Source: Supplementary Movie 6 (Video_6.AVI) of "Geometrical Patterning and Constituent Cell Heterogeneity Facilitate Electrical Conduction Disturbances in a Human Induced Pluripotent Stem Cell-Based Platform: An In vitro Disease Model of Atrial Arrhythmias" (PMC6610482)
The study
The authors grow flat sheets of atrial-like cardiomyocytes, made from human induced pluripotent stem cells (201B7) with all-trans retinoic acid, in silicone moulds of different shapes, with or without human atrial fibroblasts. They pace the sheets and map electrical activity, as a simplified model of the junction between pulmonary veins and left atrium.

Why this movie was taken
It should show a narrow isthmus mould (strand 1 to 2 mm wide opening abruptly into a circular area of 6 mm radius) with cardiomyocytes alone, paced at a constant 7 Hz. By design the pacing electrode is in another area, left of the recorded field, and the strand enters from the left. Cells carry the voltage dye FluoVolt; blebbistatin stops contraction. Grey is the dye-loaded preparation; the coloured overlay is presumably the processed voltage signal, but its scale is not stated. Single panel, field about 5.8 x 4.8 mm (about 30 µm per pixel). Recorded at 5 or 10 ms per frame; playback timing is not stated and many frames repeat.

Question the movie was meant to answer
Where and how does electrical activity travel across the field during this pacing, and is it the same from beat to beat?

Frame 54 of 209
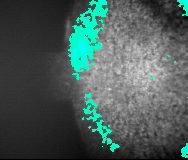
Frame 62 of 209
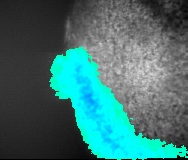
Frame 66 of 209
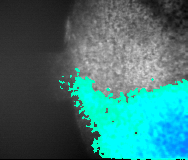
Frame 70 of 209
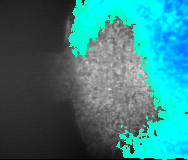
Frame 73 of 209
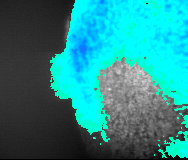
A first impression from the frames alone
The patch that repolarises last appears to predict where the next beat blocks. At frame 54 the fourth beat's signal lasts longest and densest on the upper wall. The fifth beat then stops about 0.5 mm above the mouth's upper corner (frames 59-62) while running freely down the lower wall. At frame 80 the upper wall is again last to lose signal, and the summary records that the next beat, near frame 87, lost its upper arm. The exception is informative: beat two also left upper-wall signal last (frame 26), but more sparsely, and beat three conducted there. A graded threshold in local rest time would explain all three cases. Incomplete sodium-channel recovery is the likely mechanism, but is inferred.

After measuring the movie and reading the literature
Short local rest precedes block, but imperfectly
In one fast-paced sheet of heart cells, waves on the lower wall failed on exactly the three beats with least rest, but on the upper wall, where the claim was made, one wave passed after as little rest as another that failed, so late recovery does not reliably predict the block.

The decisive tests, timed extra stimuli and repeat preparations, cannot be run on one movie, and the test that can be run goes against the finding at its own site.

The strand fires fifteen times at 14.2 frames, 7 Hz at 10 ms per frame. I turned overlay colour into a voltage-like value and measured rest between the previous loss of signal and the expected arrival of the next wave.

The frame 54 observation is real. The upper wall stays lit longest, and beat five then stops just above the corner while the lower arm runs on. Larger upper-wall signals exaggerate the contrast, so I compared beats within pixels.

On the upper wall three of eight beats block. Beat twelve fails after the shortest rest, but beat three conducts after the same rest at which beat five fails, and beat ten fails after about 10 ms more. One cut-off works at 8% of pixels. The reader's explanation, that the patch before beat three was sparser, compared frames at different phases; at matched phase it was larger. The second case is wrong: beat seven activates the near upper wall and dies further right. With levels scaled to each pixel, the upper wall recovers last before beats three, five and twelve, and two of those three block.

The lower wall, which the reader did not test, gives the best support. It blocks on three of fourteen beats, and these are the three shortest rests at every threshold, though by only half a frame. In two of the three, a wave had first come down the upper wall, so direction is a confounder. At 6.5 Hz all six blocking beats show shorter rest where they fail (AUC 0.72-0.81), but arrival delay does better (0.84-0.88), and rest fails close to the mouth.

The best account is incomplete local recovery plus another factor, perhaps mouth impulse strength, which separates eight of eight upper outcomes but not the lower ones and may be a result of block. What is seen is timing; the cause is inferred and the sodium-channel mechanism untested.

The paper plots beats five and ten in Figure 6G, by my alignment, and proposes local dispersion of refractory period with source-sink mismatch. The principle is established. What remains is a small count from one preparation.

A side lead: after beats five and twelve the next beat reaches the upper wall from the top and the strand fires 14-17 ms early, two of two; four other top-first beats show no clear advance.

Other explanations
1. Weak impulse at the mouth. As a contributor about 50%, alone about 10%. For: mouth peak hue separates 8 of 8 upper outcomes (conducted 193-199; blocked 190, 181, 177). Against: lower wall conducts b12 at 181 but fails b8 at 182, and b15 fails at 190 while b5 conducts at 190; a low peak may be a result of block; found after the fact.
2. One sharp local rest cut-off (first reader), about 10%. For: lower wall 3 of 14. Against: upper wall b3/b5 and b10; 6.5 Hz.
3. Wave direction: return waves from the top explain lower-wall failure, about 20%. For: 2 of 3 lower blocks. Against: 3 top-first beats (b6, b13, b14) conduct; b10 is not top-first.
4. Fixed defect above the mouth, under 5%. Against: upper wall conducts 5 of 8.
5. Display threshold: about 20% as the cause of the wall contrast in duration, under 3% for block. With levels scaled to each pixel, the upper wall is last only before b3, b5 and b12. Filtering and 10 ms frames leave b3 and b5 unresolved.
6. Irregular pacing, under 5%: b3 and b5 strand times lie within 0.2 frame of the fit.

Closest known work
Nearest: PMC6610482 (source, opened): same movie; plots b5 and b10 and proposes local refractory dispersion with source-sink mismatch. Left over: the count of rest against outcome.
PMC3630331 (opened, passages): canine right ventricle; states that discordant alternans creates large repolarisation gradients that can cause block, citing Watanabe 2001 and Fox 2002. Same principle; no isthmus, adult tissue.
PMC4829862 (opened, passages): neonatal rat monolayers with myofibroblasts, islands of discordant alternans and reentry under fast pacing. Same principle in culture; different cells, fibrosis, geometry.
PMC7969788 (opened, passages): review linking dispersion of repolarisation to unidirectional block.
PMC3877395 (abstract only): model of discordant alternans and wavebreak.
New at most: 3 of 14 on one wall of one preparation. The search covered only PubMed Central titles and abstracts.

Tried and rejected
Sharp upper-wall cut-off: rejected at 4 fixed levels and 4 definitions. 'Beat two sparser': rejected. b7 as near-wall block: rejected. Within-beat spatial AUC not relied on, since distance from the mouth gives the same: b5 0.70, b12 0.95, b15 0.67/0.62/0.54 by level, and b12 lower wall 0.02 at level 175. 6.5 Hz beats 7 and 11 gave AUC 0.0 and 0.33 with almost no blocked pixels (missed detections). Mouth strength alone: fails on the lower wall. Pacing jitter: rejected for b3 and b5. Video_4 and Video_5 as separate controls: rejected, decoded signals identical, at about 6.5 Hz. My earlier wording that an echo followed both upper-wall blocks is narrowed: there are three, and b10 has none.

